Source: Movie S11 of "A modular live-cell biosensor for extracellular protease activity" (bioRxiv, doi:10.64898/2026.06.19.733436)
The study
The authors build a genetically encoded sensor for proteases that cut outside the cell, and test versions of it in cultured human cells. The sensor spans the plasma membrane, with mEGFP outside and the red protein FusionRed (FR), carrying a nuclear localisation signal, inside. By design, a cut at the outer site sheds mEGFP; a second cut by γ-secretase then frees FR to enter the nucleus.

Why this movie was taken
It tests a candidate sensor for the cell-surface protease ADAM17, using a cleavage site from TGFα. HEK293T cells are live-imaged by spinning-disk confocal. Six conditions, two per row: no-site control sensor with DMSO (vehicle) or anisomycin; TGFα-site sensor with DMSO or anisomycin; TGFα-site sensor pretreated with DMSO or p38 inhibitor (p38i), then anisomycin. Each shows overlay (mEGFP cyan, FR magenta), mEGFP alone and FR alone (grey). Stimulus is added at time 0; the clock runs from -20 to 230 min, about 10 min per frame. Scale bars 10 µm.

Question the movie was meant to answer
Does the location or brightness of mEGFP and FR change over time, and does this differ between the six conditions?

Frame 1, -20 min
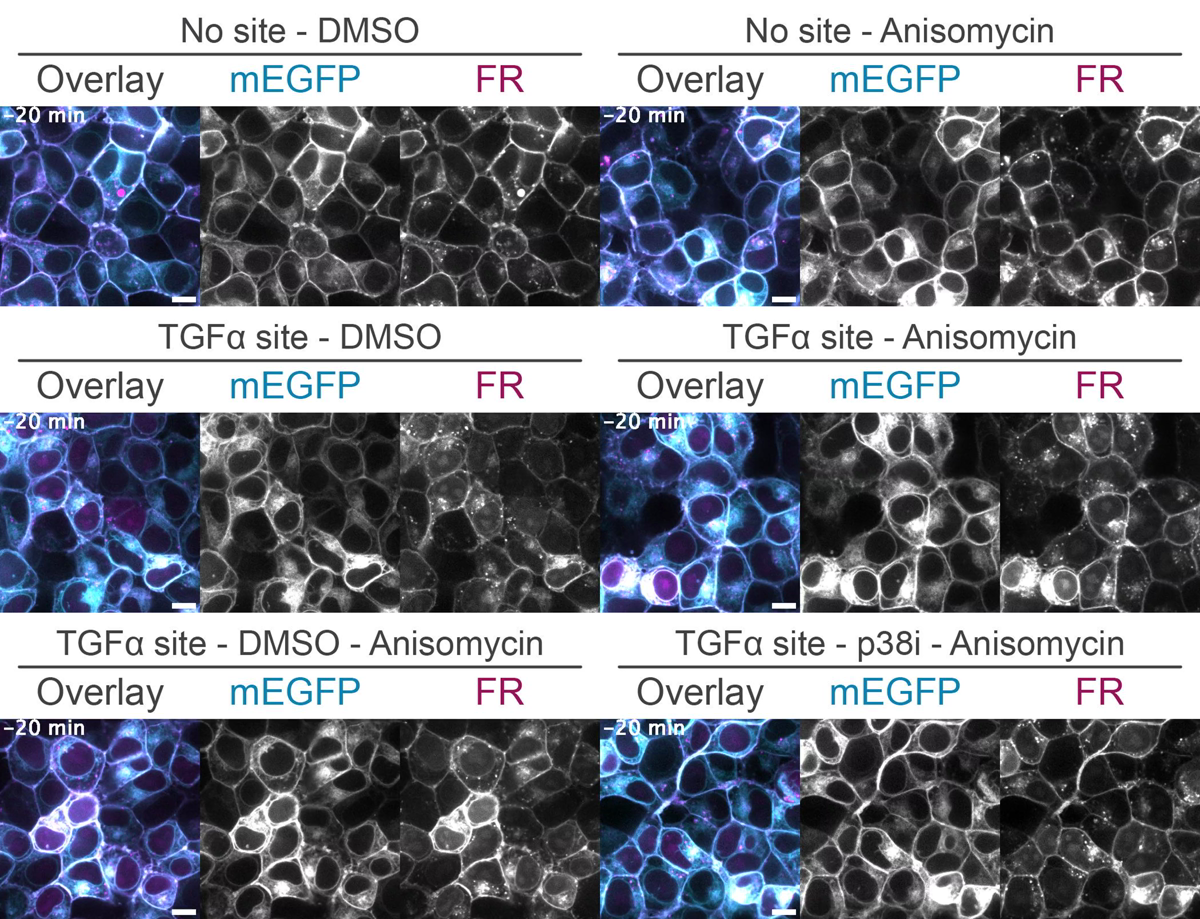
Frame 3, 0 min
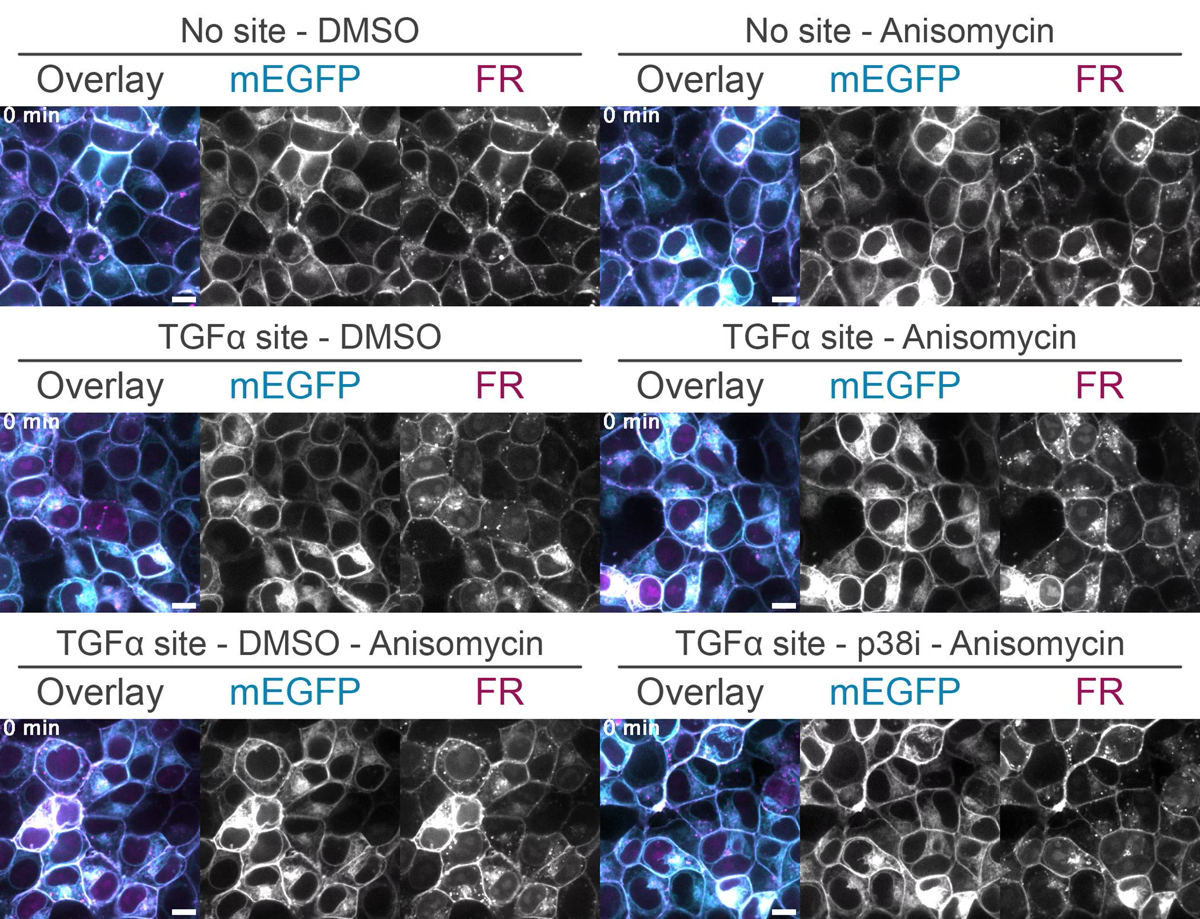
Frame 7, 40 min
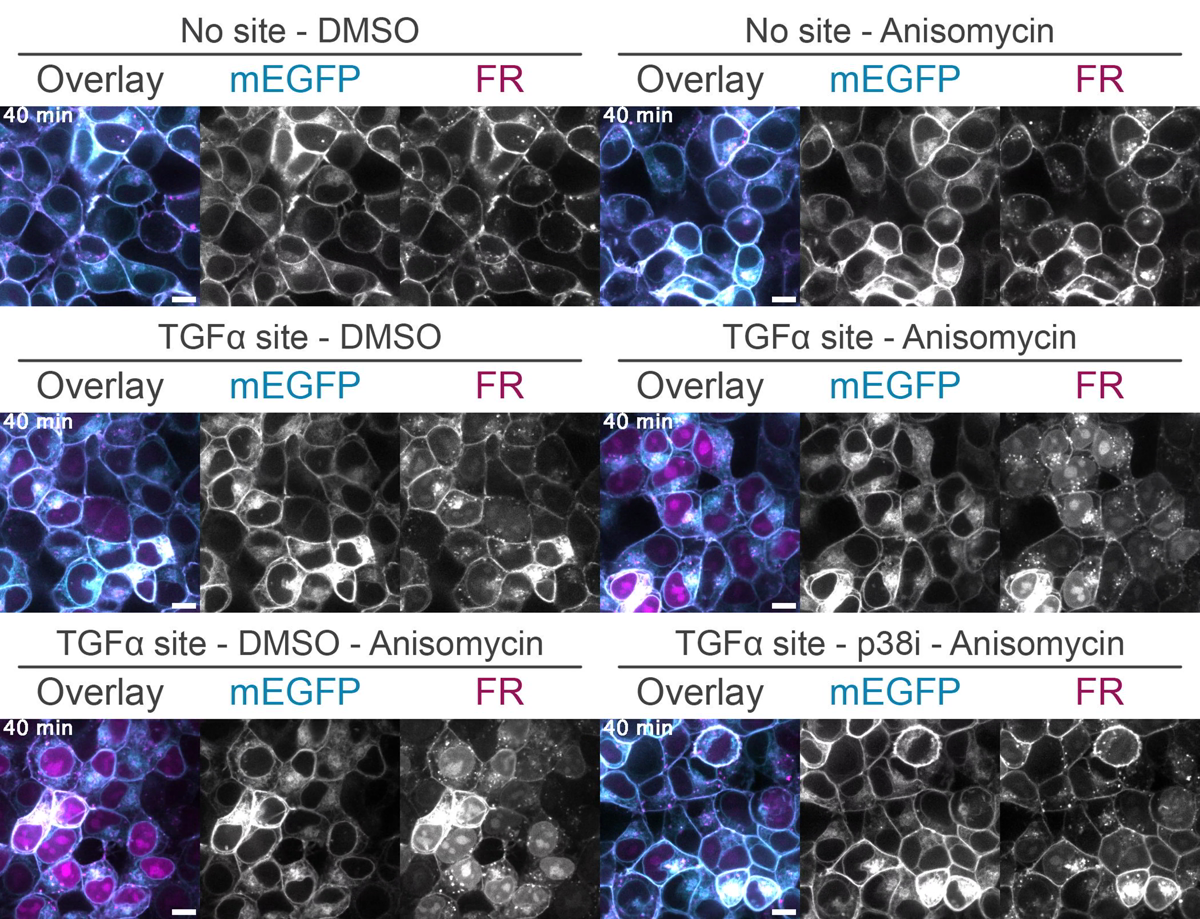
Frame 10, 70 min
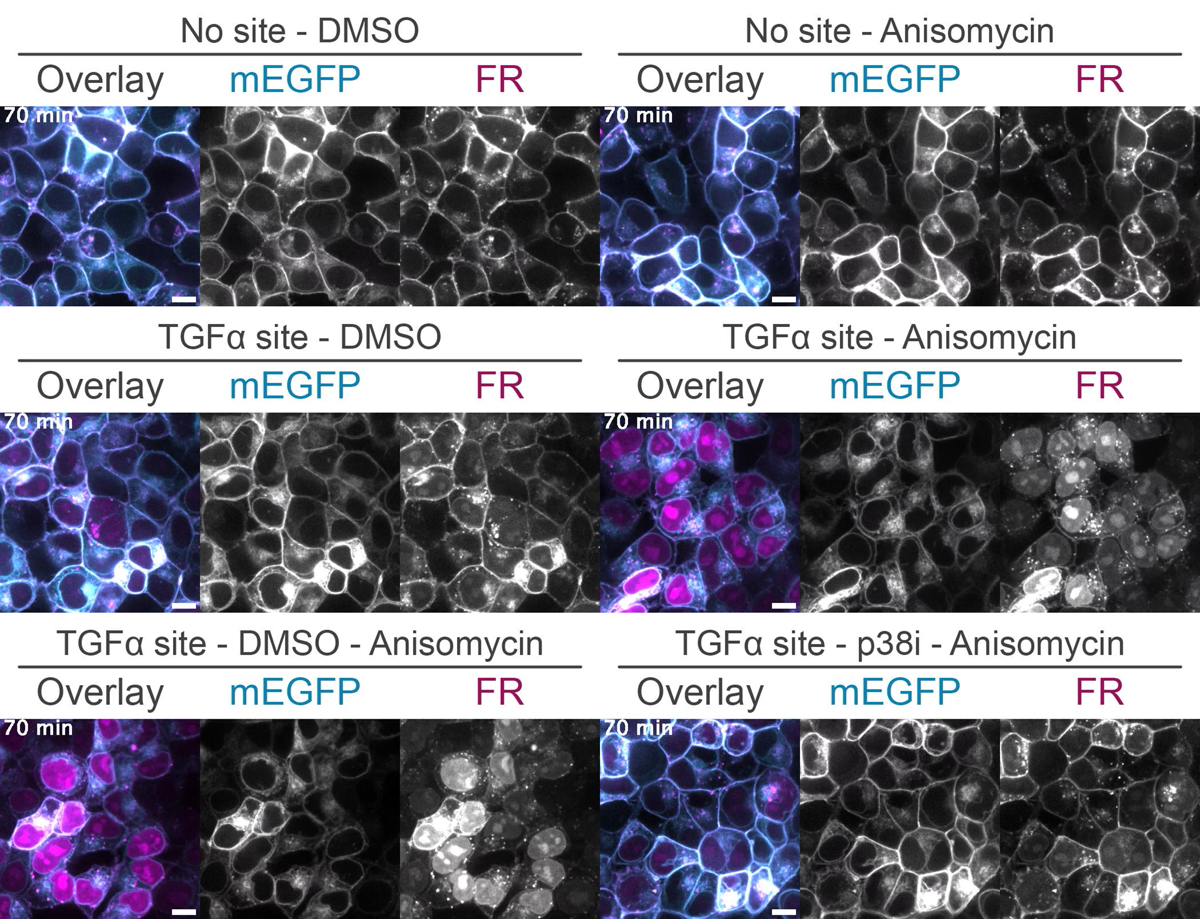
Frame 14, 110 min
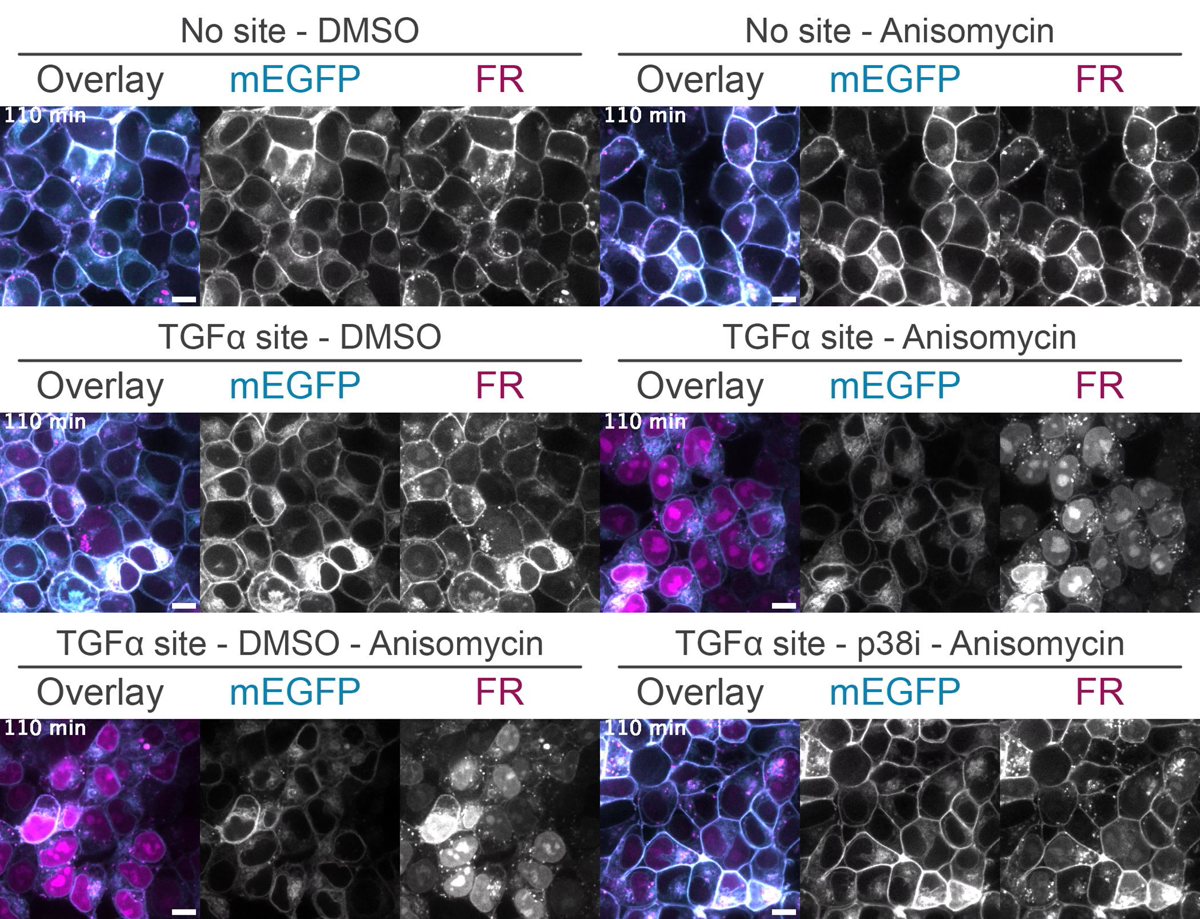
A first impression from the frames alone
Unstimulated TGFα-site cells steadily gain surface sensor, as if a basal cut was relaxing during imaging. Seen: border FR rises progressively, by well over half by the earlier notes, and border mEGFP rises less. There is no nuclear burst, and no-site DMSO cells change far less. Known: handling, medium change and light stress can activate p38 and ADAM17. Inference: the site-bearing sensor may start below its uncleaved level because mounting or vehicle addition raised shedding, and cells then recover. The 'baseline' would then already be a partly stimulated state. Rising expression or a slow focus drift are alternatives, but no-site DMSO argues partly against a general effect.

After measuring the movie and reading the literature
Unstimulated cells redden, but probably not from recovery
In one field of unstimulated kidney cells the red half of a protease sensor brightened by over half in four hours, but it brightened throughout the cell, two other movies of the same cells barely show it, and true recovery from cutting looks different, so the cause is probably not a relaxing cut.

The tests this claim most needs, knockout cells without stimulus and a time course from the medium change, could not be run. The paper's nearest tests come out against it.

The sensor carries mEGFP outside and FR inside. If a basal cut were relaxing, intact sensor should build up at the surface and nuclear FR should fall relative to it. In one HEK293T field the rise is real: border FR x1.77, mEGFP x1.27 by about 220 min, no-site vehicle flat; by tile medians x1.54 and x1.11. But FR rises alike at every brightness level, in interiors and in nuclear centres, and my nucleus/membrane proxy stays at 0.46 to 0.44 while detecting anisomycin (0.50 to 1.12).

The large gain repeats in 0 of 2 other HEK movies. The paper's pooled nucleus/membrane ratio is flat in six samples (Fig. 5h), with nuclear half-life 149 min. When HEK cells truly recover after protease washout, membrane FR stays flat and mEGFP climbs (Fig. S5b), the reverse of this field, although with another site and some FR bleaching. An ADAM17-inhibited HEK field given PMA shows no FR/mEGFP rise. I judge the recovery reading unsupported here. A field-specific rise in total sensor, with slow FR and some optical change, fits best; that cause is inferred.

A weaker feature recurs. FR/mEGFP rises in five of five unstimulated TGFα-site fields (x1.40, 1.28, 1.10, 1.82, 1.42), one only in 4 of 9 tiles, against x1.00-1.06 in four no-site vehicle fields. Against site specificity, a TEV-site PBS field drifts about x1.17.

In MCF10A (two movies) relaxation is more plausible. Cells leave EGF medium an hour before imaging. FR rises x1.4-1.5 in vehicle and about x2 with ADAM17 or γ-secretase inhibitors, and the paper's nucleus/membrane ratio declines (Fig. 7e). Yet no-site PMA cells also gain FR, interior/border FR rises in one vehicle field, and the authors suggest synthesis for the related decline after PMA. 

The logic is that of tandem timers (PMC4725204), so at most this is a new case of a known kind, seen in single displayed fields. Raw membrane FR and mEGFP from existing knockout wells would decide: if knockout cells redden equally, ADAM17 is not the cause.

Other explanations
(1) First reader: a handling-raised basal cut relaxes in HEK (about 10%). For: site-bearing field gains, no-site DMSO does not; FR gains more than mEGFP, as an ageing slow-red/fast-green pool would (principle, PMC4725204). Against: (a) the paper's real HEK recovery after protease washout has the opposite pattern, membrane FR flat near 0.4 while mEGFP climbs from about 0.3 to 0.6 (Fig. S5b; other site, complete cut, FR bleaching noted by authors); (b) pooled N/M is flat near 0.47 over 6 samples (Fig. 5h) although nuclear FR half-life is 149 min; (c) nuclear FR rises; (d) HEK TMI+PMA field shows FR/mEGFP x1.00. Untestable here: ADAM17-knockout HEK intensities or a time course from the medium change.
(2) Basal shedding leaves FR stubs (about 10%). For: DAPT+PMA x4.3. Against: mEGFP rises in S11.
(3) Focus, packing or display alone (about 20%). Against: channels differ.
MCF10A is separate and only suggestive of relaxation (about 55% there). For: FR x1.4-1.5 in vehicle, x2.0-2.3 with TMI; N/M falls more in TGFα-site than no-site (Fig. 7e). Against or ambiguous: starting FR differs between fields; no-site PMA also gains (x1.22 FR, x1.48 interior-subtracted); S14 vehicle interior/border FR rises 0.35 to 0.42, not falls; no-site PMA N/M also falls and authors suggest synthesis; S15 vehicle FR declines again after about 300 min; EGF withdrawal was never varied.

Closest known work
Nearest: PMC4725204 (opened in passages), TimerQuant. Same: slow/fast fluorophore ratio rises as degradation falls. Differs: no sheddase sensor; fluorophores stay joined. What would remain new is only the application to a shedding sensor's baseline, and that is unproven.
PMC12322884 (opened in passages): almost half of FusionRed molecules carry an immature chromophore. Differs: no kinetics in these cells.
PMC6548237 (abstract only): tandem timers in plants. PMC8880048 (abstract only): constitutive ADAM10/17 activity is low, rises on stimulation. PMC9654401 (abstract only): iRhoms and stimulated TGFα shedding. 
Six searches returned no report of baseline recovery in a dual-colour shedding sensor; this is a limited search.

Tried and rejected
Rejected: saturation (<=2.2% FR pixels); threshold or black-level effect; repeated frames (differences 20-29 grey levels); one bright cluster (8/9 tiles); shared lamp or camera drift (no-site DMSO flat, a check, assuming one acquisition). Anisomycin wells are not used as proof of shedding, since no-site anisomycin also shifts (x1.17). Not accepted: FR/mEGFP drift as specific to an ADAM17 site in HEK, because the TEV-site PBS field drifts about x1.17 (frame interval assumed 5 min). Not possible: ADAM17KO vehicle fields (the five movie openings were used, and S13 shows mitosis crops), pre-addition hours, reliable single-cell tracking in 198-pixel crops. The reader's refuting test is ambiguous, since an inhibitor added 60 min earlier can itself start a recovery.

